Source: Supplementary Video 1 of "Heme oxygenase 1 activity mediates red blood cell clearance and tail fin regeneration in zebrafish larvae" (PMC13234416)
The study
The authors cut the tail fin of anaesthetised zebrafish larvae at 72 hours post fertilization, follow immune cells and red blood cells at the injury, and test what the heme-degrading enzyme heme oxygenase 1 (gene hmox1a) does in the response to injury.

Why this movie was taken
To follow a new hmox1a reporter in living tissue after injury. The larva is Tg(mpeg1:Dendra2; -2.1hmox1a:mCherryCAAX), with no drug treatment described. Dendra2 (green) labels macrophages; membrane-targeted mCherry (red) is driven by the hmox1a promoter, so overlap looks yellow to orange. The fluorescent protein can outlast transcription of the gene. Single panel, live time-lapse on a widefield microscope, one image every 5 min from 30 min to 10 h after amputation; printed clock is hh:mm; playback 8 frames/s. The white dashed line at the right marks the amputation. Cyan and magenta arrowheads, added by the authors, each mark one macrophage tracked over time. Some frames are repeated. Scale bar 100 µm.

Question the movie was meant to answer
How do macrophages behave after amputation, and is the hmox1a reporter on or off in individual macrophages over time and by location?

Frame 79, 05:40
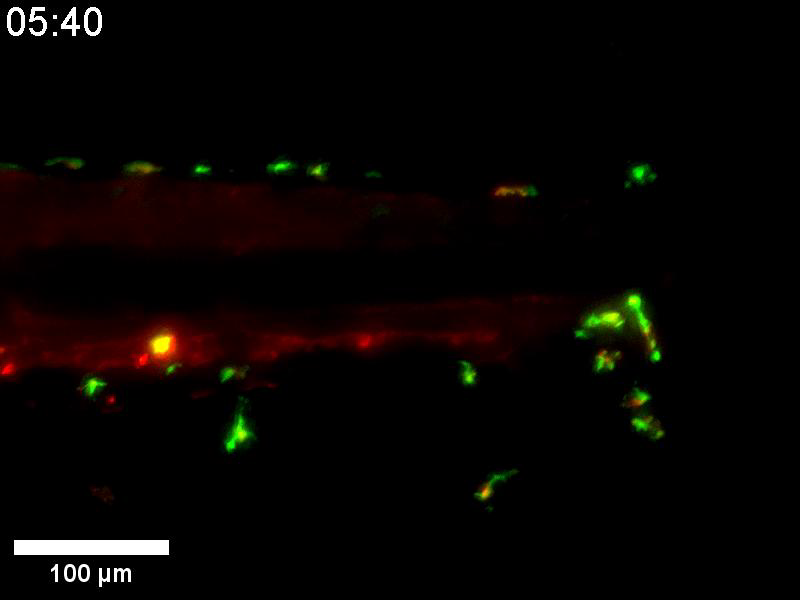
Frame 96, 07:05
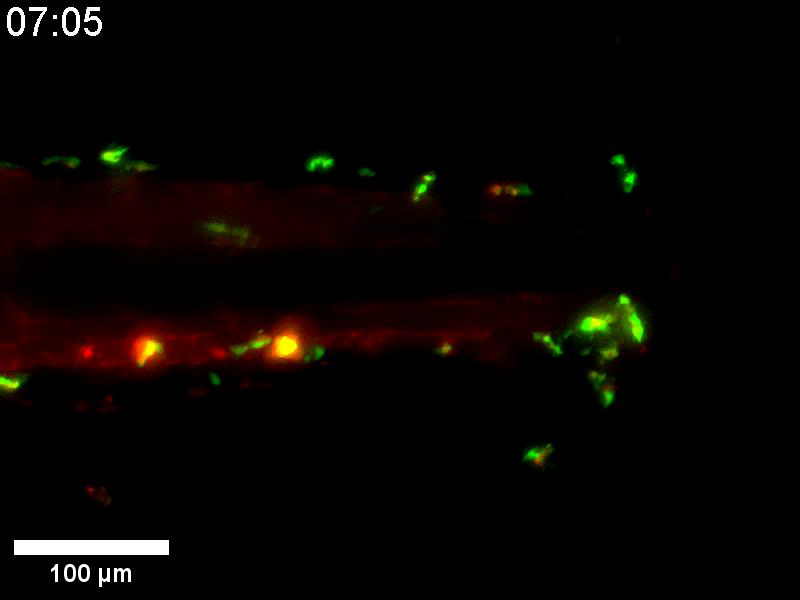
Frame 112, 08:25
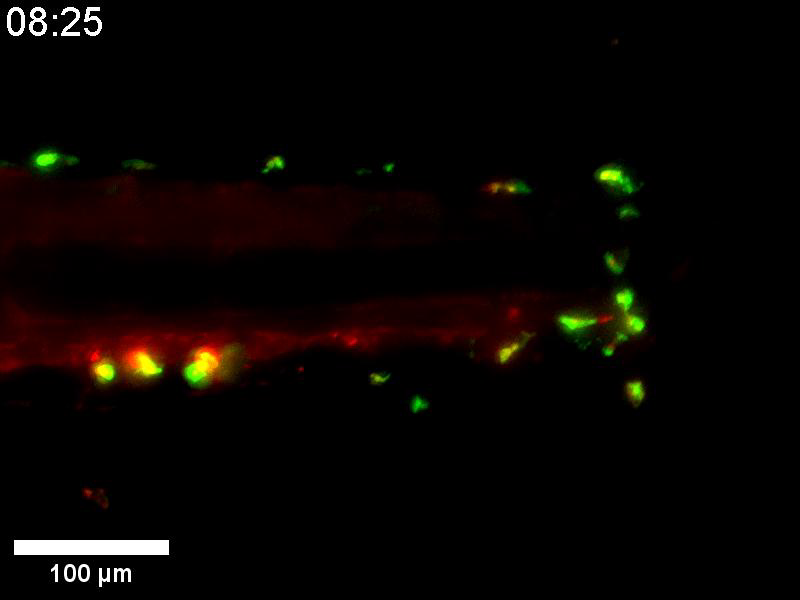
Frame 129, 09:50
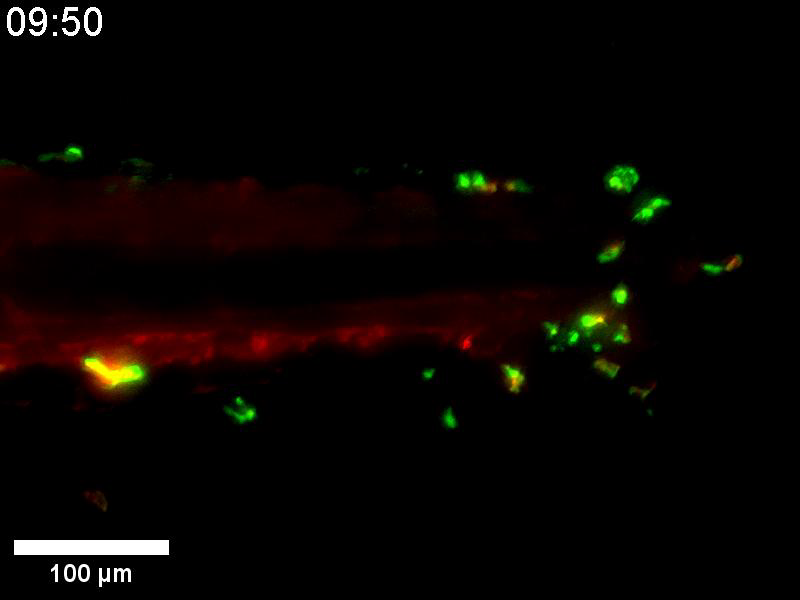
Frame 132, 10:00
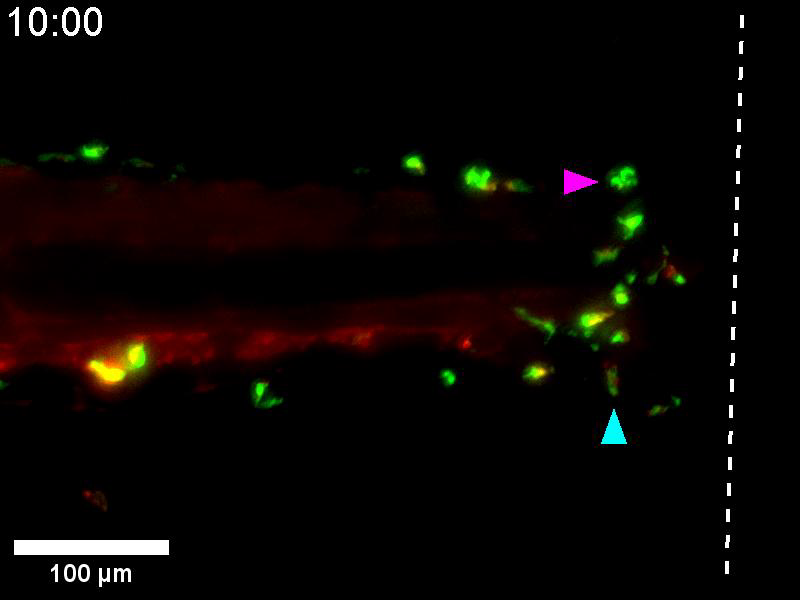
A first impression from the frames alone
A recruited reporter-positive macrophage probably divides beside the wound. The isolated cell retracts its processes, stays nearly spherical from 08:00 to 08:20, elongates, becomes two-lobed and separates by about 08:45 into two bodies of similar Dendra2 that spread again. This sequence and timing fit mitotic rounding and cytokinesis. Recruitment is usually treated as the sole source of early wound macrophages, so division within 9 h would add a local source and affect how reporter-positive cells are counted.

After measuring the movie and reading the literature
Macrophage at a fish wound splits in two
About eight hours after a zebrafish larva's tail fin was cut, one of the two immune cells the authors tracked rounded up and split into two smaller moving cells; one macrophage in their second movie did the same, and two events are no more than the known background rate of macrophage division would give.

What cannot be tested comes first: there is no nuclear label and no uncut larva, so mitosis is inferred from shape, and any role of the injury is untested.

Macrophages gather at a cut fin mainly by migration, and the authors follow two of them to ask whether the hmox1a reporter stays on. One of those two, the ventral 'Macrophage 1', appears to divide beside the wound. From 07:10 to 07:50 it is one branched cell of about 200 µm2. At 08:00 it pulls in its processes and stays nearly circular and in place for five frames (solidity 0.96-0.97). It then lengthens, is two-lobed at 08:30 and is two bodies by 08:40-08:45, which spread and crawl. No frames are repeated in this window. The two bodies together have the area and roughly the green signal of the original cell, not double.

Some measurements are less tidy. Summed mCherry is higher afterwards (23k against 14-19k), green clips while the cell is round, and the daughters are unequal (129 v 80 µm2). The cell also showed a green and an orange lobe earlier, as two cells travelling together might. But its size is that of one ordinary cell, a neighbouring cell has similar zoning, and two cells seen touching made no sphere. I put division at 92%.

The other movie has one matching event: a dorsal-fin macrophage rounds at 06:21, is two-lobed at 06:36 and is two cells by 06:42. It stands about 100 µm from the cut, so it repeats the division but not its place at the wound. Thus n = 2 divisions in 2 movies, 1 of them in a cell recruited to the wound. Rounding alone is not diagnostic.

The text passages and figures checked do not mention either division. Fig. 3B shows Macrophage 1 as one cell at both times; the arrowed 10:00 cell is most likely one daughter, although a contact at frame 126 makes that an inference.

The wider claim, that division is a notable local source of wound macrophages, is not shown. In uninjured larvae about 11% of mpeg1+ macrophages divided in 16 h at 56-72 hpf (PMC7237208). With 76 tail macrophages this predicts about 5 and 2 divisions in the two movies; I found 1 and 1 with a search that undercounts. There is no sign of excess. Dividing macrophages in mouse wounds are also known (PMC10930651).

Verdict: a real, once-repeated split, unreported by the authors, in a new setting for a known behaviour. A nuclear marker and cut against uncut counts would settle it.

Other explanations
1. Two macrophages travelling as one, then parting (6%). For: the body often shows a green and an orange lobe (frames 80, 84-90), and the daughters differ in size and red/green. Against: the pre-split area (about 200 µm2) is that of one ordinary blob (median 178 µm2); the neighbouring cell has similar two-colour zoning; the pieces are about half-size; a doublet would not be expected to hold a sphere for 5 frames; when two cells touched at frame 62 no sphere formed and they parted a frame later (one case).
2. A second cell arriving beneath or from out of focus (1-2%). Against: area should rise and does not. For: summed mCherry is somewhat higher afterwards.
3. Apoptosis or fragmentation (<1%). Against: both bodies spread and move afterwards.
4. Rounding without division. It does occur: a dorsal cell in Video 1 frames 63-77 rounds repeatedly and its later neighbour arrives separately. Rounding alone is not enough; here a split follows.
5. Repeated frames, drift or focus (<1%). Against: no repeats in the window.
6. Injury-driven rather than baseline division: not excluded, but the counts show no excess.

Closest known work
Nearest: PMC7237208 (opened; eLife 2020). Same: live imaging of dividing mpeg1+ macrophages in zebrafish, about 11% in 16 h at 56-72 hpf in controls. Differs: uninjured, younger, no hmox1a reporter. Left as new: one filmed division of a macrophage that had moved to a fin wound, and that the paper's tracked cell is the one dividing. 
PMC10930651 (opened): proliferating monocytes/macrophages in mouse skin wounds by flow cytometry over days; species, time and method differ. 
PMC7604347 (opened in passages): larval heart injury compared with tail injury, cell migration; no macrophage division in the passages returned. 
PMC12861901 (opened in passages): macrophage RNA-seq at 2, 5 and 29 h after fin-fold cut, mentions up-regulated 'positive regulation of cell population proliferation' genes, chiefly growth factors; no macrophage mitosis in the passages returned. 
PMC4067955, PMC5596562 (search abstracts only). The search was 7 queries of open-access titles and abstracts, so absence from print is not shown.

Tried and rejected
- Automated round-then-split search, Video 1: 11 persistent round tracks, of which the known event is the only one kept as a division. I inspected two further tracks in close-up: a dorsal cell met by a separate arriving cell and a ventral cell that did not cleanly split. The rest were judged from the numbers only.
- Same search, Video 2: 13 tracks, and it missed the real event, which I found by eye while viewing another hit. The detector undercounts and no rate is claimed. Not every track was inspected.
- Other Video 2 hits: (190,349) is not a division; the cell near (411,160) looks like two bodies in frame 34 but one by 35.
- Unequal inheritance of mCherry: the red/green difference fluctuates frame to frame, so not claimed. My earlier idea that division dilutes the reporter is dropped as untested.
- My earlier background estimate used assumed cell numbers; replaced by the supplement's count.

